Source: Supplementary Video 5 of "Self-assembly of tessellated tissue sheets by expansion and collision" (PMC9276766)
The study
The authors grow separate flat, single-layer epithelial tissues in silicone stencils on collagen IV-coated plastic, remove the stencils, and film how neighbouring tissues interact. They vary tissue shape, width, cell density and cell type.

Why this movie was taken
It compares three pairings of rectangular tissues, all of genetically identical wild-type MDCK (dog kidney epithelial) cells with no drug. Top: control pair matched in size and density. Middle: width mismatch, 1 mm (left) against 0.5 mm (right), same starting density. Bottom: density mismatch, high (left) against low (right), about 2600 and 1800 cells/mm², same size. Grey texture is 4x phase contrast. Green and magenta are segmented membrane-dye signals showing only which starting tissue cells belong to; the colours swap sides in the bottom panel. Black is cell-free space. One frame per 20 min; clock 0 to 2880 min (48 h), starting about 30 min after stencil removal. Scale bar 250 µm.

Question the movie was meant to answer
How do the edges of the two tissues, and any boundary between them, behave over time, and does a difference in width or cell density matter?

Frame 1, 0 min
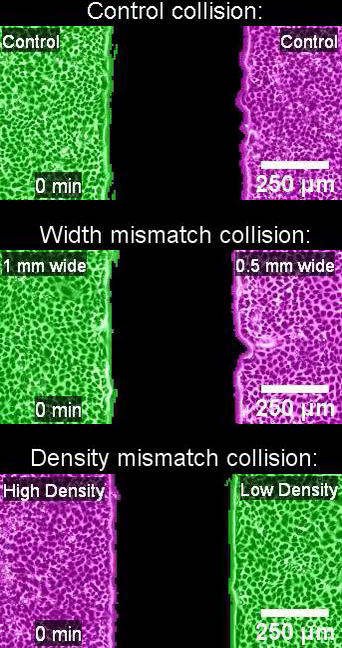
Each MDCK sheet is a single layer of kidney epithelial cells, tied together by E-cadherin junctions linked to actomyosin and gripping collagen IV through integrins. In other MDCK work, removing a barrier lets edge cells extend lamellipodia and crawl into the open space, pulling followers through their junctions, while crowding restrains cell movement and division behind them. When two fronts meet, contact usually halts forward crawling and new junctions can form. Since all the cells here are genetically identical, the experiment asks whether tissue-scale mechanics alone, set by width or by cell packing, can move the boundary after contact.

About 30 minutes after release, all three pairs are still separate, facing each other across roughly 430–480 µm of cell-free substrate. The sheets are confluent and their fronts still largely keep the stencil's straight outline, with no multicellular fingers, so collective migration has barely begun. A thin, fairly smooth margin outside the packed cells may be early spreading, though the segmentation mask blurs its exact limit. The 0.5 mm tissue has a notch in its front, probably a seeding or stencil defect. In the density pair, the high-density cells look smaller and more tightly packed than their low-density neighbours, so the intended crowding difference is present before contact.

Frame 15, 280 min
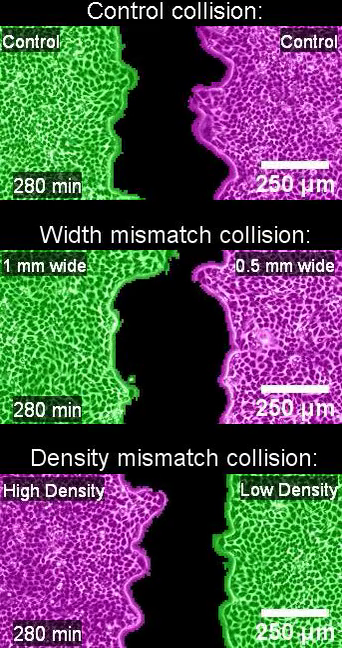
The sheets have switched from near-static edges to collective migration, with the fronts breaking into multicellular lobes and fingers. Edge cells probably crawl on lamellipodia and tow followers through E-cadherin junctions. The bands of cells trailing each tip support this, since the sheets stay continuous. The smooth, concave stretches between lobes barely advance; in other MDCK fronts, contractile actomyosin cables hold such stretches back, but actin is not labelled here.

Advance is very uneven. The 1 mm tissue's largest finger, visible by 100 min, has gained about 240 µm (roughly 50 µm/h) and nearly meets a lobe from the 0.5 mm tissue, whose notch has closed. The high-density front forms lobes by 40 min and reaches up to about 190 µm, while the low-density front stays straighter and gains far less. Crowding may help drive that lead, but the matched control fronts also differ, so local leader formation matters too. No pair has touched yet.

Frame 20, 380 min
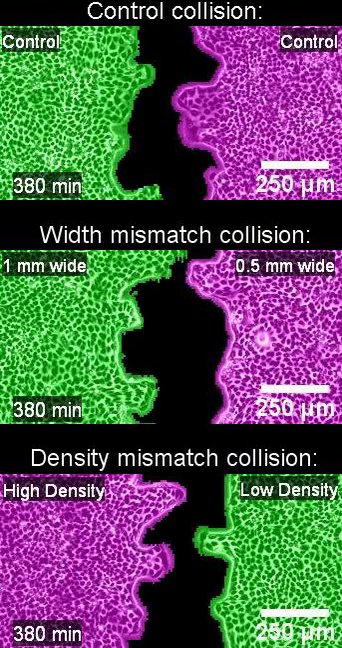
Leader-driven migration is now recruiting more of each front, so fingers lengthen while the edge between them lags. In the 1 mm tissue, a small bulge and a lower lobe become multicellular protrusions, gaining roughly 75–85 µm (45–50 µm/h), while the concave edge between them barely moves. Cells in the lower finger stretch along its axis, consistent with leaders pulling followers through intact junctions.

The 1 mm tissue's largest finger slows to about 20 µm/h before any visible touch. Contact just outside the field, or leaders turning aside, could explain this; these frames cannot say which.

In the density pair, a low-density finger now gains about 70 µm, close to the 70–90 µm of the high-density fingers, though most of its front stays straighter. Crowding is therefore not needed for fast local advance; it may instead affect how many fingers form. The matched controls also advance unevenly. All visible gaps remain open, so no boundary exists to test yet.

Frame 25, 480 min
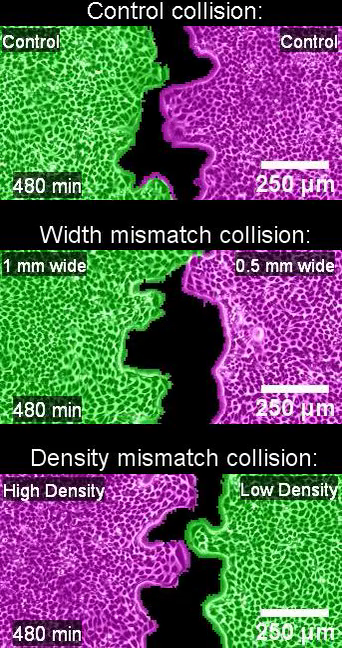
The first visible boundary has formed: by 440 min the 1 mm tissue's largest finger touches the 0.5 mm tissue's lobe at the edge of the field. Over the next 40 min the contact barely shifts and neither sheet visibly overruns the other, as expected if contact suppresses forward lamellipodia. New cadherin junctions may be forming there, but the dye labels tissue origin, not adhesion. This strengthens the earlier idea that the finger slowed because of contact just out of view.

Free edges keep migrating. The 1 mm tissue's two lower fingers gain roughly 55–85 µm, while most of the 0.5 mm front creeps by about 20 µm or less. In the density pair, the high-density central finger gains about 60 µm and the low-density finger about 35 µm, leaving them side by side and almost touching.

The controls remain separate, so the opposite-label rim appearing suddenly on one lobe is a segmentation error, not cell exchange. It is too early to judge boundary displacement.

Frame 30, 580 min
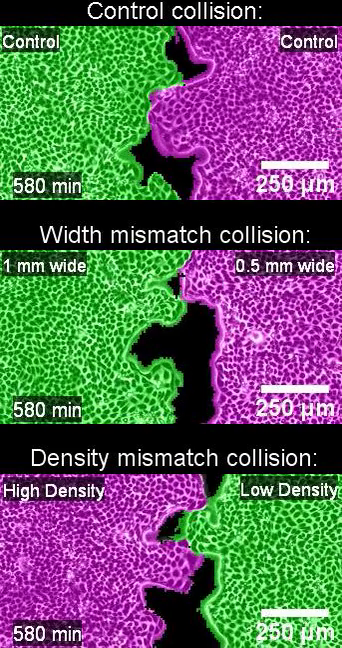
All three pairs are now joining, each through a few leading lobes. The controls first touch by about 540 min, when a lobe that has advanced roughly 45 µm meets the opposite front. In the density pair, the central fingers touch by 500 min and the upper high-density lobe makes a second contact by about 540 min. The 1 mm tissue's middle finger gains about 80 µm to reach the 0.5 mm lobe, trapping a cell-free pocket that the edges around it are closing.

Local geometry seems to decide what stops. The older width boundary stays nearly fixed, consistent with contact inhibition, while free edges keep moving. The high-density central finger slides past the low-density fingertip and gains another 45–50 µm where substrate remains open, so contact on one flank does not halt a whole finger.

Neither mismatch clearly displaces a boundary yet; large gaps remain, and touching margins cannot show whether cadherin junctions have formed.

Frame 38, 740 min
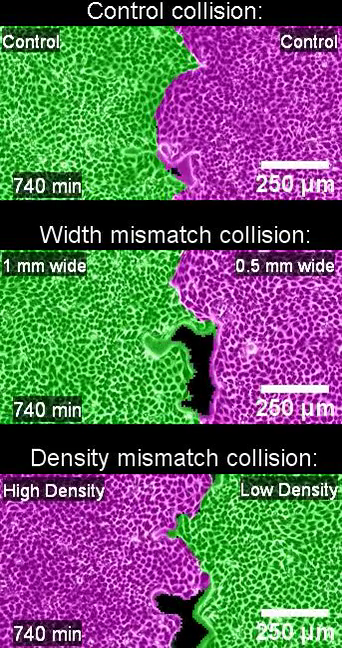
The sheets are now zipping their separate contacts into boundaries. As each gap shuts, probably by crawling and perhaps purse-string contraction at concave edges, migration shifts to the remaining openings. The controls have sealed almost completely into a curved interface that still carries the imprint of the right tissue's lobe, which is pushed back only about 25–35 µm.

In the width pair, the 1 mm tissue's middle finger is not halted by contact: it slides along the flank of the 0.5 mm lobe, side by side with it, and gains about 110 µm (roughly 40 µm/h) to reach the nearly static front beyond. Its cells stretch along that path. Meanwhile the 0.5 mm lobe fills the trapped pocket and moves about 30 µm the opposite way, so the wider tissue has no uniform advantage. The textureless patch in the 1 mm sheet is probably a newly pinched-off gap that segmentation has filled.

The density pair behaves similarly: a low-density lobe occupies its pocket, while the high-density lower finger gains about 55 µm. These shifts reflect gap filling, not yet clear boundary displacement.

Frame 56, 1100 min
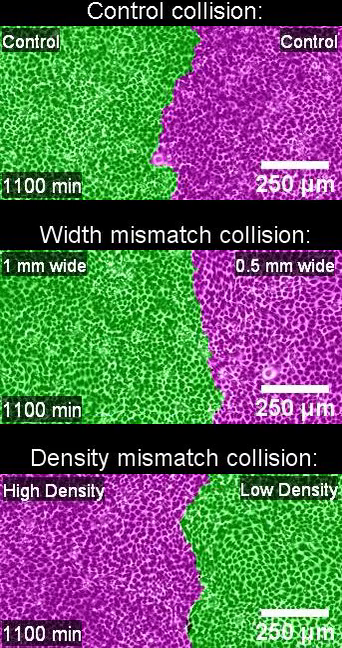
The sheets have finished sealing and now meet along continuous tissue-to-tissue boundaries: the control closes by about 800 min, the mismatched pairs between 860 and 920 min. Textureless patches in the 1 mm sheet shrink and vanish, supporting the reading of trapped gaps. With free substrate gone, leader crawling probably gives way to push and pull across the interface, as cells behind the fronts become smaller and more crowded, perhaps through division and continued inflow.

Lobes and notches mostly smooth out. The control shifts roughly 50 µm one way at some heights and the other way elsewhere, with little net bias. The density boundary also mainly straightens: its notch moves about 50 µm toward the low-density tissue, while the bulge below retreats about 25 µm.

The width boundary gives the first hint of bias. The 0.5 mm lobe is pushed back about 90 µm, and after sealing much of the interface gains 40–50 µm toward the narrower tissue. Its cells look larger than their neighbours, so a crowding difference may have emerged despite equal starting density. Straightening could still contribute.

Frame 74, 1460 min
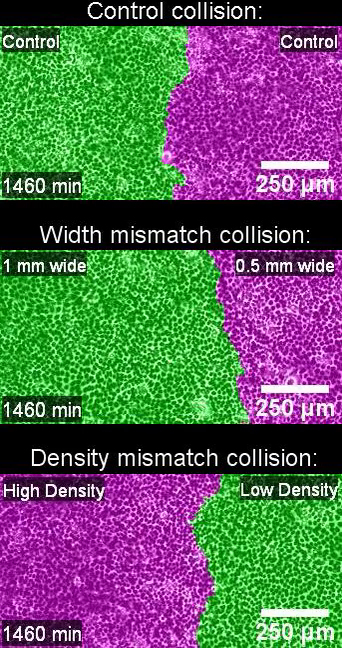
The mismatched boundaries now drift as a whole, while the control only reshapes. The 1 mm tissue advances along the whole interface by about 65–125 µm (mean 90 µm, roughly 15 µm/h). Cells on both sides stream the same way at about 5–18 µm/h, and a rounded cell or debris riding on the 0.5 mm sheet moves about 80 µm with them, so the narrower tissue is displaced bodily rather than overrun. At first its cells move faster at the interface than farther back, which would compress them; they also become visibly smaller and catch up with the 1 mm tissue's cells, so division may contribute too.

The high-density tissue gains about 35–55 µm over most of its front, notch and bulge alike, mostly in the later hours. Straightening cannot explain that shared shift, so bias toward the low-density side is now clearer. Low-density cells stream away slightly faster than the sheet behind them, so pull from their outer side, beyond the view, may add to push.

The control's cells flow apart, away from the boundary on both sides at up to about 12 µm/h. Its interface retreats about 40 µm at one end and gains about 35 µm at its notch, with little net bias. This fits unequal crowding pressure unbalancing a flow that is symmetrical in matched pairs, though force is not measured. The sheets stay separate, without visible large-scale mixing.

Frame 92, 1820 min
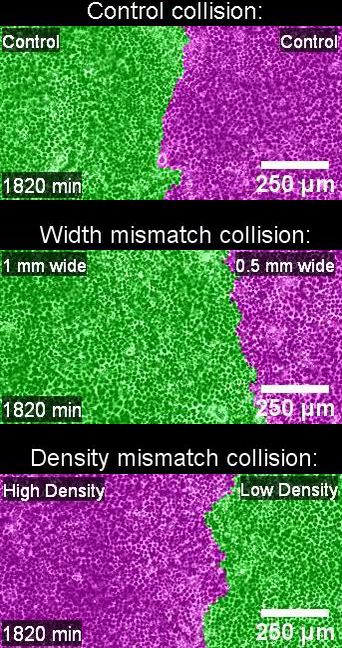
The two mismatched boundaries keep drifting as cell flow continues behind them, while the control still shows no forward shift. The 1 mm tissue gains about 25–65 µm (mean 50 µm, roughly 8 µm/h, slower than before). Its upper and lower parts advance by similar amounts in irregular steps, so the interface largely keeps its tilt. Cells several hundred micrometres behind it stream the same way at about 10 µm/h, and a bright patch inside the 1 mm sheet travels about 35 µm with them by 1640 min, so the displacement involves the sheet and not only its edge.

The high-density tissue gains about 40–70 µm at notch and bulge and about 15–30 µm lower down. The interface broadly keeps its shape as it moves, strengthening the case for tissue-scale displacement over smoothing. The low-density cells again move faster (about 5–15 µm/h) than most of the high-density sheet behind, so they are carried or drawn outward as well as pushed. The control slips back about 10 µm on average, up to about 20 µm locally, partly undoing its earlier shift, as in back-and-forth jostling.

Cells become somewhat smaller in most sheets, including the low-density one, so continued division is probably raising crowding. As packing evens out, the pressure difference, and with it the drift, should fade; the width pair's slowing fits this, though general crowding would slow it too.

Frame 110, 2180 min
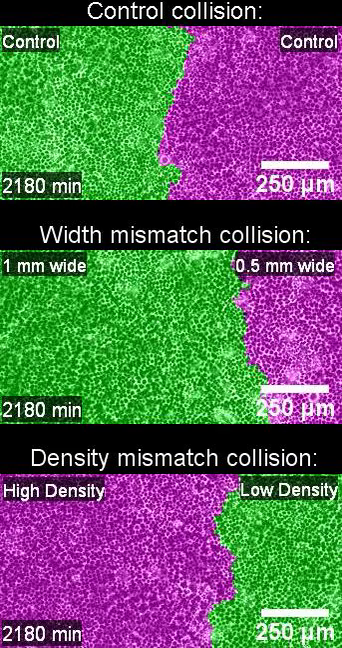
Both mismatched boundaries keep creeping the same way but more slowly. The 1 mm tissue gains about 25 µm on average along its interface (roughly 4 µm/h), unevenly: some stretches gain 35 µm, others under 10 µm. The high-density tissue gains about 25–30 µm over much of its notch and bulge, up to about 50 µm locally, and about 15–25 µm below them, nearly all of it before about 2060 min, so its drift is now slowing too. Its boundary still largely keeps its shape, so this remains displacement more than straightening.

The slowing is not confined to the interfaces: cells in every sheet, including both controls, fall from about 4–16 µm/h to about 2–4 µm/h. Cells also look smaller throughout. In other MDCK work, division raises density until crowded cells jam (PMC5990758), so jamming probably slows the boundaries, perhaps together with a packing difference that is running down.

The control's notch, with a rounded body beside it, barely moves; elsewhere the interface shifts about 15–20 µm or less. From about 2000 min, a small tongue of 0.5 mm tissue lags beside a 1 mm projection, suggesting local interlocking at the interface, without large-scale mixing.

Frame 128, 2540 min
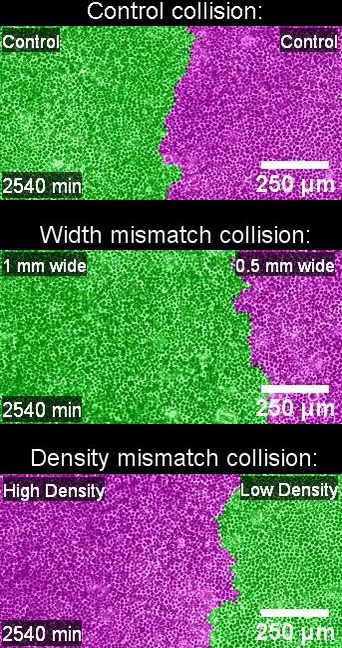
The tissues are settling into a nearly arrested, packed state, and the boundary drift has almost run out. Over six hours the 1 mm tissue gains at most about 15–20 µm along parts of its interface (up to 3 µm/h) and almost nothing at its ends. The high-density tissue gains about 10 µm or less at notch and bulge, and none below. That is barely more than the control's shifts of up to about 15 µm, which go in both directions.

Cells are now small and finely packed on both sides of every boundary, so the packing difference has probably mostly evened out. Jamming must also matter: cell speed is down to about 1–2 µm/h in all six sheets, including the controls, where no imposed difference had to run down. How much each process stops the mismatched boundaries cannot be told here.

The control notch, the step in the density boundary and the 0.5 mm tissue's small tongue all persist. Cells therefore probably rarely trade neighbours across the interface, and no strong boundary tension is straightening it, as might be expected between identical cells. Neither mismatched boundary recoils, so the territory gained is kept.

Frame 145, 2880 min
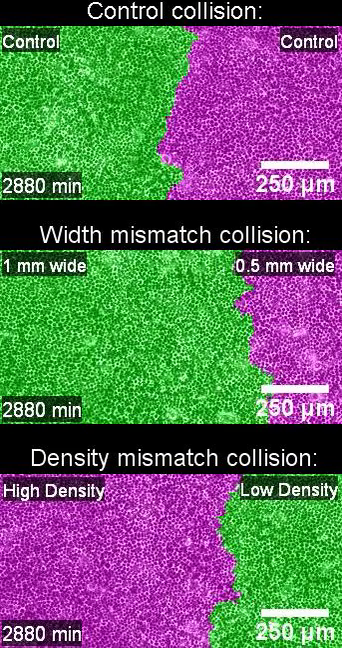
The tissues have reached a near-standstill as crowded, stable neighbours. Over these last 5.7 hours no boundary moves more than about 10–15 µm anywhere. Both mismatched interfaces shift only slightly, about as little as the control's, so neither bias can still be told from local jostling. The control notch, the density step and the 0.5 mm tissue's tongue all persist, which again fits little neighbour exchange.

Across the movie, fingers closed the gaps in all three pairs. Afterwards, the wider and the denser tissues displaced their partners by about 180 and 120 µm on average and kept that ground, while the matched pair mostly reshaped. Genetic differences are therefore not needed for a winner. One mechanism could serve both cases: in other MDCK work, free edges advance at the same speed whatever the sheet's size, so small sheets thin transiently while large ones only become denser (PMC7498264). The 0.5 mm tissue, equal at the start, would then meet its neighbour at lower density. Neither pressure nor traction is measured, and each case is a single pair.

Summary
Each MDCK sheet moves as a connected epithelium: edge cells probably crawl on integrin-based lamellipodia and pull followers through cadherin junctions. Released about 30 min before the clock starts, the sheets formed small lobes within the first 40–100 min and then multicellular fingers (280–480 min) that advanced at up to about 50 µm/h while concave edges lagged. First contacts came at 440–540 min. The contacts then zipped together, and all three pairs were essentially sealed by about 920 min.

With free substrate gone, the system probably changed from edge crawling to push and pull across a shared interface. Between 1100 and 1820 min the 1 mm tissue displaced the 0.5 mm tissue, and the high-density tissue displaced the low-density one. In both mismatched pairs cells near the boundary streamed the same way on both sides (about 5–18 µm/h, from about 1280 min in the density pair), whereas control cells flowed apart from a boundary that only jostled back and forth. Cells became smaller everywhere, probably through division and compression. Drift slowed after about 1820 min and was almost gone by 2540 min. Control cells slowed too, to 1–2 µm/h, so general crowding helps stop motion, besides any evening out of packing. The boundaries did not recoil by 2880 min.

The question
Partly answered. Free edges finger and meet unevenly in every pair, matched or not, so early edge shape does not reveal the mismatch. After sealing, it does matter: comparing 1100 with 2880 min, the wider tissue gains roughly 140–210 µm (mean about 180 µm), and the denser tissue about 130–150 µm over most of its boundary but only about 80 µm lower down. The control shifts by about 25 µm or less at most heights, without consistent direction. Most drift occurs before 1820 min. The sheets remain separate territories. Each condition has one example here in a limited field, but the same study's movie of 1.5-, 2- and 2.5-fold density mismatches shows boundaries moving about 110, 230 and 350 µm after 880 min, so the effect grows with mismatch. Pressure and traction are not measured, and the outer free edges, which may pull on the sheets, are out of view.

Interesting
1. The 0.5 mm tissue's cells look larger than its partner's at 1100 min, despite equal starting density, and catch up by about 1460 min. Spreading may turn a width difference into a density difference; small MDCK sheets thin transiently in other work (PMC7498264). Moderately sure. Test: count nuclei over time, and seed the narrow tissue denser to see whether displacement cancels.

2. The mismatched interfaces become more jagged while drifting (about twice as rough at 2880 as at 1100 min), whereas the control's roughness hardly changes, and notches persist. This suggests low boundary tension with little neighbour exchange, perhaps roughened by divisions. Fairly sure about persistence, less about fine jaggedness, which segmentation could exaggerate. Test: track individual cells, laser-cut interface junctions to measure recoil, and image E-cadherin and myosin.

3. Some fingers slide past an opposing lobe and keep advancing where substrate is open (500–740 min). Contact inhibition may act locally on each cell edge rather than halting a whole finger. Moderately sure. Test: image Rac activity and lamellipodia during staged fingertip and side contacts.

